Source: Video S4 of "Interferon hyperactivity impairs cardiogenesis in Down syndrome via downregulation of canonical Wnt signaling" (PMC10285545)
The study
The authors differentiate human induced pluripotent stem cells (iPSCs) from people with Down syndrome and congenital heart defects (DS/CHD), and from healthy donors, into cardiac cells. They test what interferon and Wnt signalling do in this process.

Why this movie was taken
It belongs to a set of three: control line C68 with DMSO, DS/CHD line D49 with DMSO, and D49 with 1 µM tofacitinib, a JAK inhibitor. This one should be D49 with DMSO (the vehicle), on day 13 after induction of differentiation. It is a single greyscale view, apparently transmitted light, with no fluorescent marker described. The fixed black corner brackets, the numbers 3.3, 4 and 5 and the central cross appear to be a microscope framing reticle, not cells or a clock. Frame interval, playback speed and scale are not given.

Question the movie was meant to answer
Is there spontaneous contraction in this culture, and if so where, how often and how strong?

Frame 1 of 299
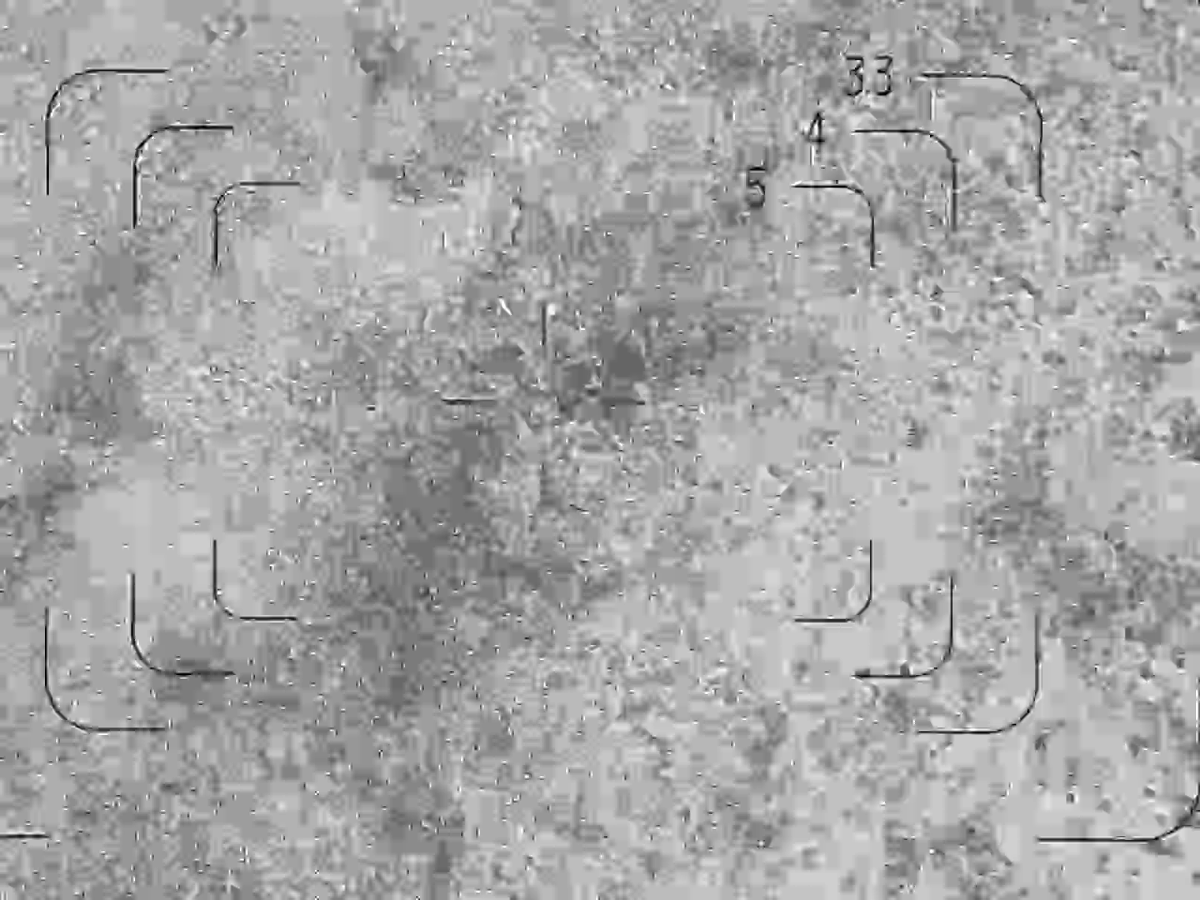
By day 13 this culture should be a mixed sheet descended from trisomy 21 iPSCs, in which any cardiomyocytes sit among non-muscle cells. The frame fits a confluent, uneven layer: granular cell material fills the field, and broad darker bands, one running through the centre, are probably where cells have piled up and scatter more light. Paler areas between them are probably thinner. Compression blurs individual cell borders, and without a marker I cannot tell muscle from stroma.

In iPSC-derived cardiomyocytes generally, immature pacemaking currents and calcium cycling depolarise the membrane spontaneously. Calcium entry triggers release from the sarcoplasmic reticulum, sarcomeres shorten, and gap junctions spread the beat, so a well-coupled patch tugs its neighbours rhythmically.

Getting there requires Wnt signalling to rise for mesoderm, then fall for cardiac commitment. Chromosome 21 carries four interferon-receptor genes, including IFNAR1 and IFNAR2, so an extra copy can heighten JAK–STAT signalling. The study asks how these pathways affect differentiation; this vehicle-treated culture, with JAK uninhibited, is the reference for tofacitinib.

A single frame cannot reveal whether the sheet is beating or resting. The test is whether any region shortens and relaxes repeatedly while the reticle stays fixed.

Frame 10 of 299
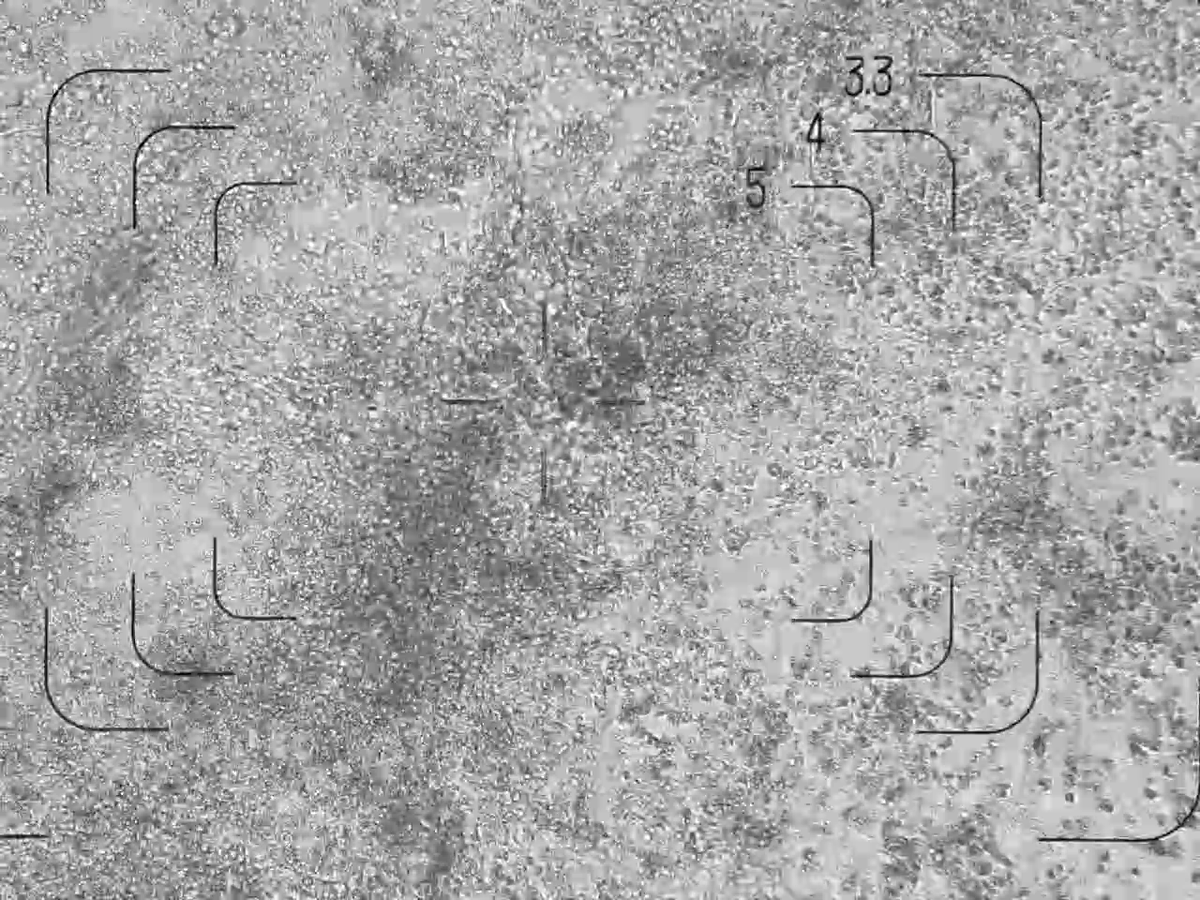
The culture shows no contraction over these frames: the dense bands and pale gaps keep their positions relative to the fixed reticle, and no patch shortens and recoils. The growing detail is video compression resolving, so it does not mean that the cells are becoming more granular. Ten frames of unknown duration could easily fall between beats, and the early blur could hide small twitches, so this does not yet show that the tissue is quiescent.

The sharper view shows how unevenly the cells are organised. Small, bright-edged cells crowd the centre and one flank, while on the opposite side small dark cells or clumps lie scattered over paler ground. That weakens my earlier description of a confluent layer, since the pale ground could be thin, spread cells or bare substrate. If cardiomyocytes are present, such gaps could limit how far a beat spreads, because gap junctions require cell contact; appearance alone cannot identify them.

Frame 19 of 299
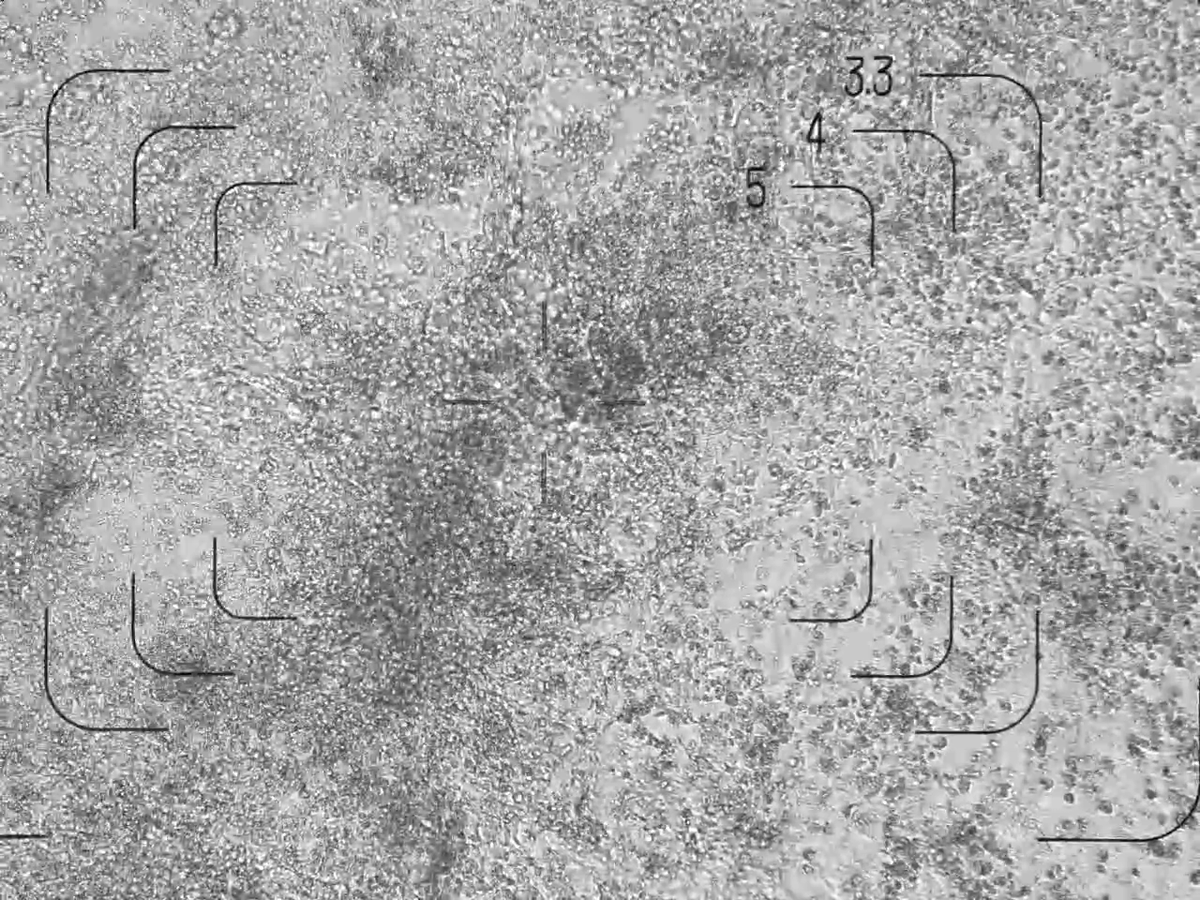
The culture now beats: from about frame 14 muscle contracts among the scattered dark cells, and the shortening sweeps across the layer. The scattered cells jerk within about two frames toward the sparse side. The dense central band follows two to three frames later and is pulled the same way, and the clump by the central cross is drawn toward the tissue beside it. The reticle stays fixed and each region moves in one consistent direction, so this is tissue motion rather than compression flicker. The pull is small, about a fifth of the width of a small dark cell, which is easy to miss when the field is viewed whole.

A wave that starts on one side and crosses the layer is what gap-junction coupling would produce: an early region depolarises, current passes from cell to cell, and calcium entry sets off each neighbour's twitch. The culture therefore contains working, connected cardiomyocytes. The pacemaker itself probably lies beyond the sparse edge of the field. In other iPSC-cardiomyocyte sheets, however, the order of contraction does not always match the order of excitation (PMC7511828), so the first movers need not be the first cells to fire.

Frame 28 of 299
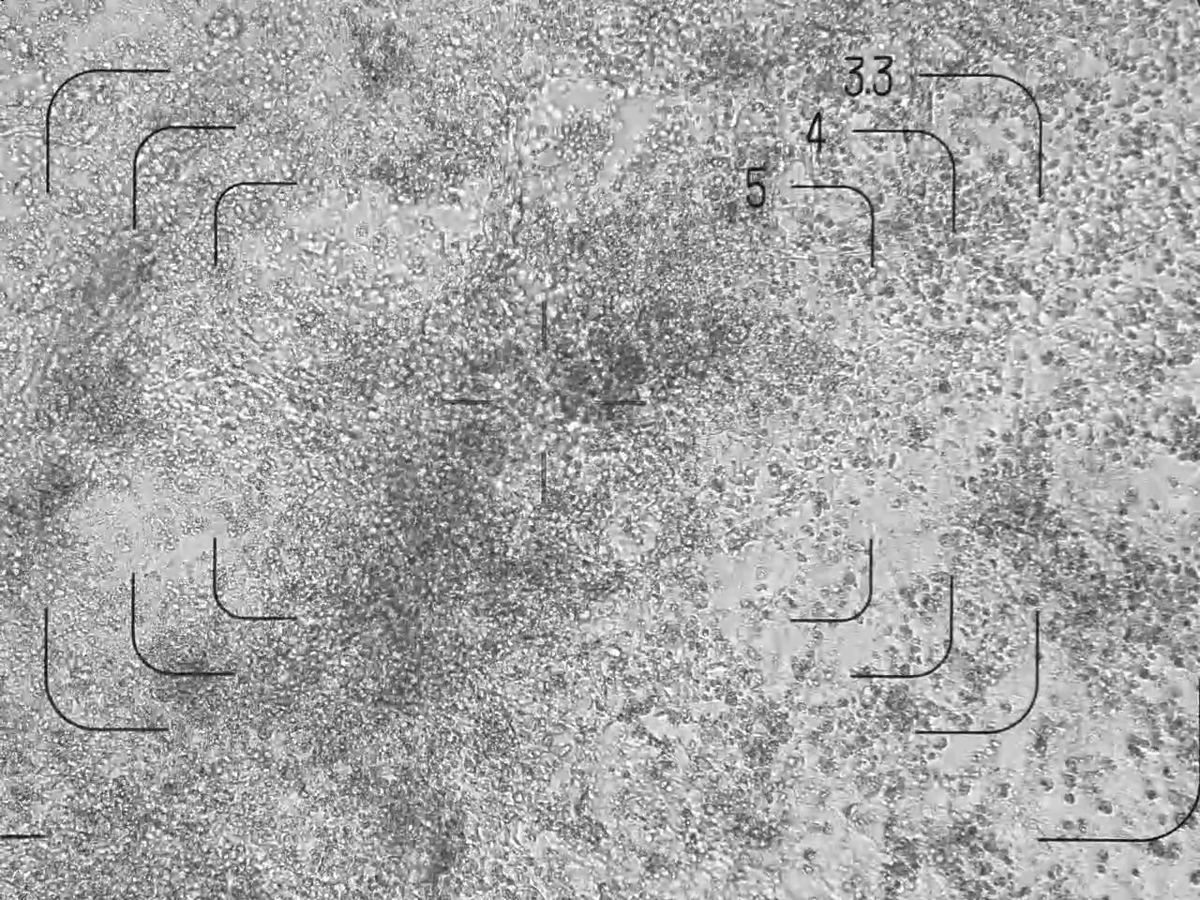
The contracted state is now held rather than released. The dense central band and the clump by the central cross stay displaced by about a fifth of a small cell's width throughout these frames, with the clump still creeping slightly further in, while the scattered dark cells that fired first are already easing back. A plateau of some fifteen frames after a two-frame upstroke fits sustained calcium: in immature cardiomyocytes generally, a long action potential keeps calcium channels open and the sparse sarcoplasmic reticulum clears calcium slowly. This movie reports only the shortening, so that is inference.

The streaked, apparently elongated cells on one flank begin to shift from about frame 24, roughly ten frames after the beat began, and by only about a fifth as much as the band. They are either passive stroma stretched by the contracting sheet, or muscle that is weakly coupled and excited late. Their small, delayed response shows that the beat's mechanical reach fades toward that side.

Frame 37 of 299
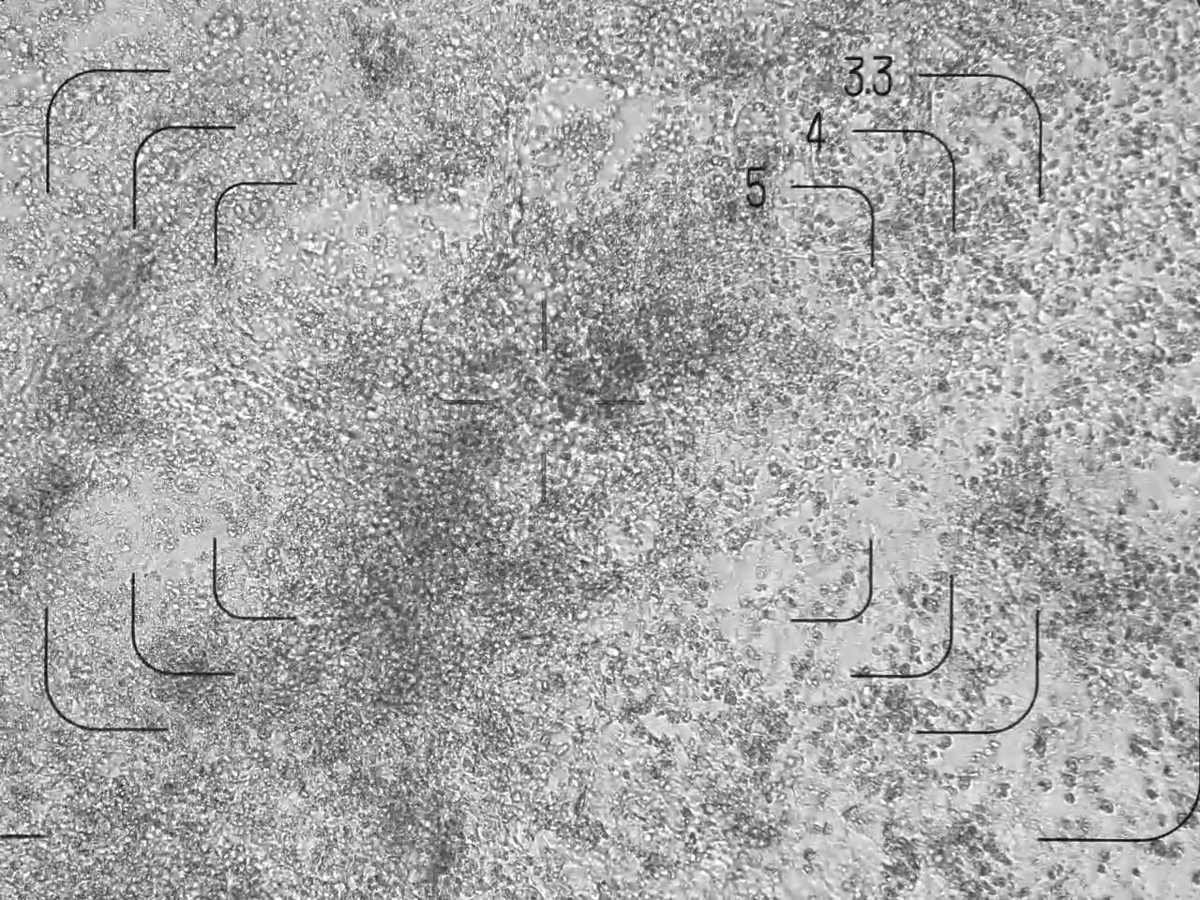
The culture relaxes, region by region. The scattered cells let go first and by about frame 31 swing past their resting position toward the central band, which is still shortened and probably drags the slack tissue with it. The band then releases, and by frame 37 it is back at rest and the clump by the central cross most of the way. A patch near the outer edge of the scattered cells behaves differently: it moves furthest at about frame 31, while its neighbours are relaxing, as if muscle there stays contracted longest and pulls on tissue that no longer resists.

Relaxation needs calcium pumped back into the sarcoplasmic reticulum and out of the cell, so this staggered release suggests that calcium clearance or twitch length differs between patches, as it often does in mixed, immature cultures. Elastic recoil of passive cells and matrix then restores the layer's shape. The scattered dark cells are carried back and forth with the pale ground around them, so most of them are attached to the moving layer rather than lying loose.

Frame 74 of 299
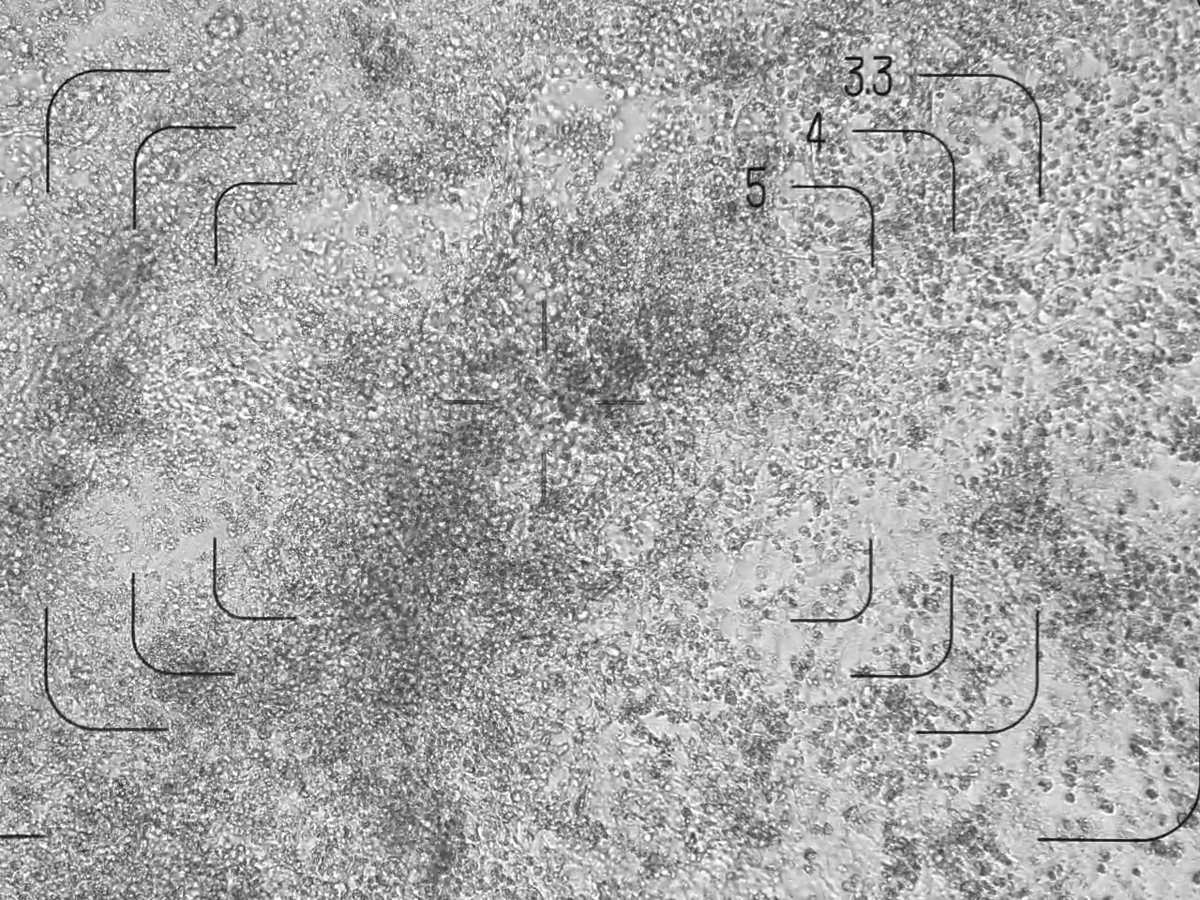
The culture rests, then fires again. After the first relaxation the layer holds still from the early forties to about frame 49, and at frame 50 a second contraction begins among the scattered cells and reaches the central band between two and three frames later. It repeats the first beat closely: the same regions move in the same directions by nearly the same amounts, hold for about fifteen frames, and are mostly relaxed by frame 74.

The two beats start 36 frames apart, about 50 per minute if the movie plays at 30 frames per second. Such a pause followed by an identical wave fits spontaneous pacemaking: between beats, immature cells drift back toward threshold through inward pacemaker current and calcium-driven exchange, and the same early region wins again. A repeated path also suggests that the coupled network is stable from one beat to the next. Only about a quarter to a third of each cycle is spent at rest, so the contraction is long relative to its rate.

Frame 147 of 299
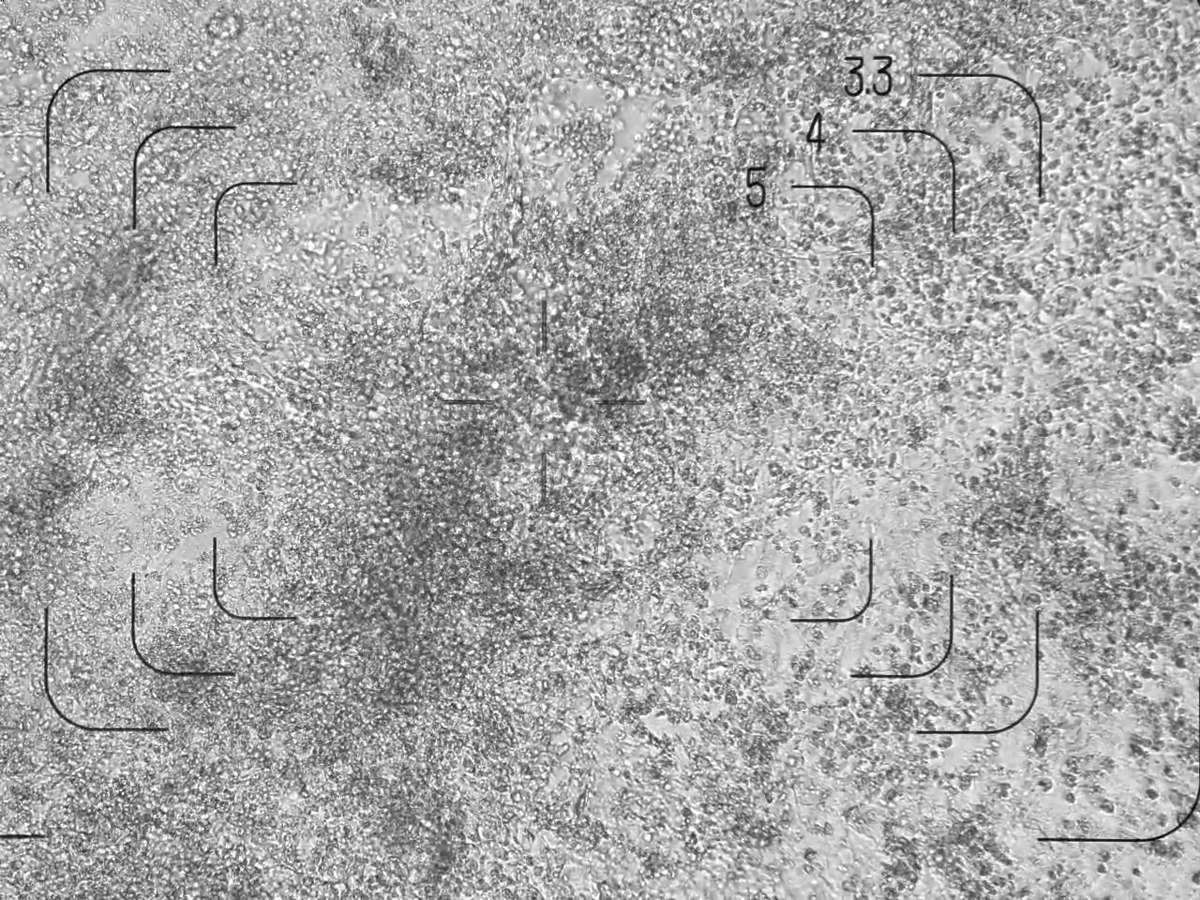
The culture beats twice more, with contractions starting at about frames 86 and 122, and by frame 147 the second of these has almost finished relaxing. Both waves again start among the scattered dark cells, cross to the central band in two to three frames, and displace the tissue by about the same small distance. The interval is still 36 frames, so the pacemaker is firing steadily rather than in bursts.

The edges of the crowded layer do move, and the scattered dark cells on the pale ground move with them. That ground therefore carries force, probably through thin, spread cells or matrix linking the dark cells. Local tissue area shrinks by only about two percent where shortening is strongest, first among the scattered cells and later beside the clump by the central cross, while the tissue ahead of the wave is briefly stretched. Weak net shortening could mean few muscle cells, poorly aligned or immature sarcomeres, or stromal cells and matrix resisting the pull; movement alone cannot separate these.

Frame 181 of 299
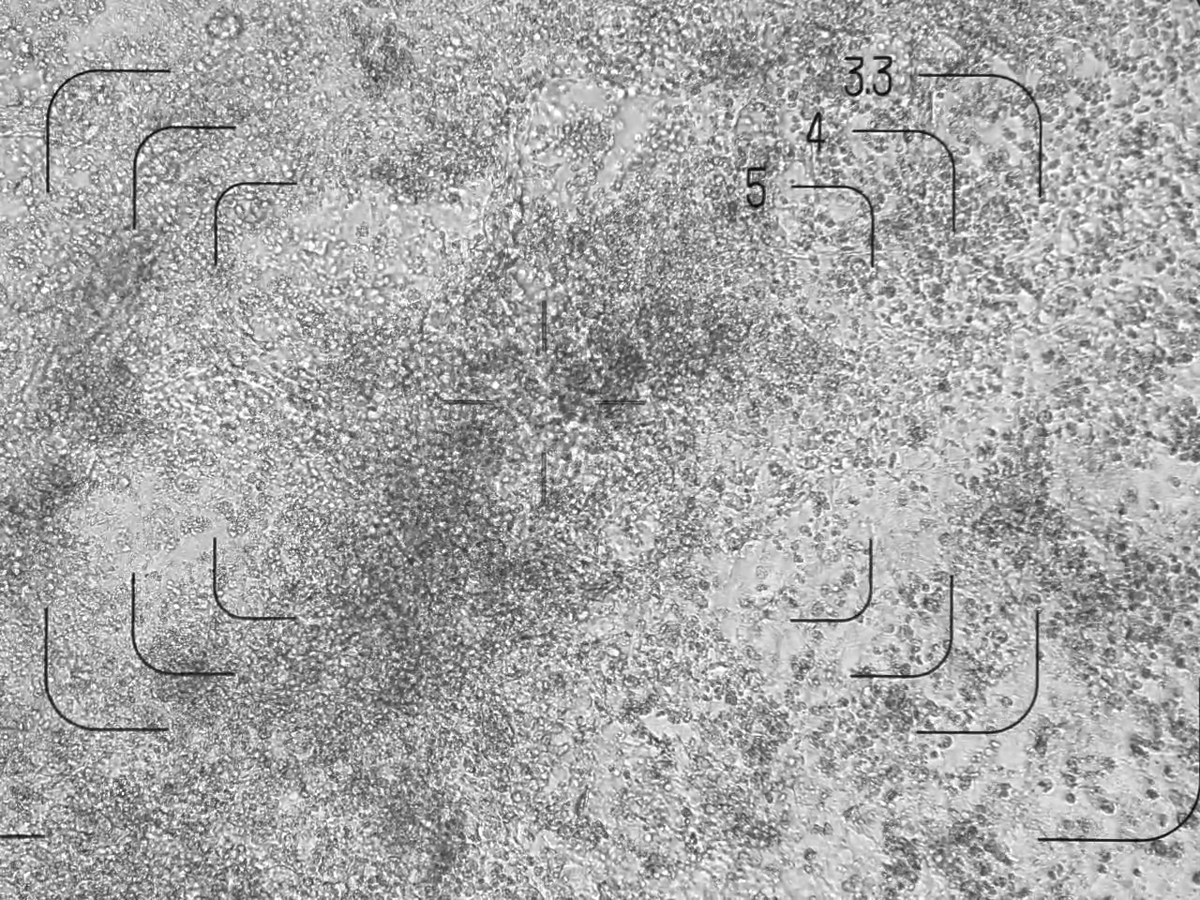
The culture completes one more full contraction in this interval, its fifth. Shortening starts among the scattered cells at about frame 158 and arrives in the central band at about frame 161; both regions hold, and by frame 181 they have nearly relaxed. The streaked flank again shifts late and slightly, so its weak, delayed response is a repeatable property of that region.

Beat strength has not faded: the peak displacement matches the earlier beats and the tissue returns to the same shape afterwards. There is therefore no sign of contracture, which would leave the layer shortened between beats, or of the layer peeling from the dish. The whole field also drifts slowly and uniformly against the reticle by less than half a dark cell's radius, which is more likely the dish or stage settling than tissue creep.

Constant strength at constant rhythm suggests that each beat releases and then recovers a similar calcium load, although calcium itself is not recorded here.

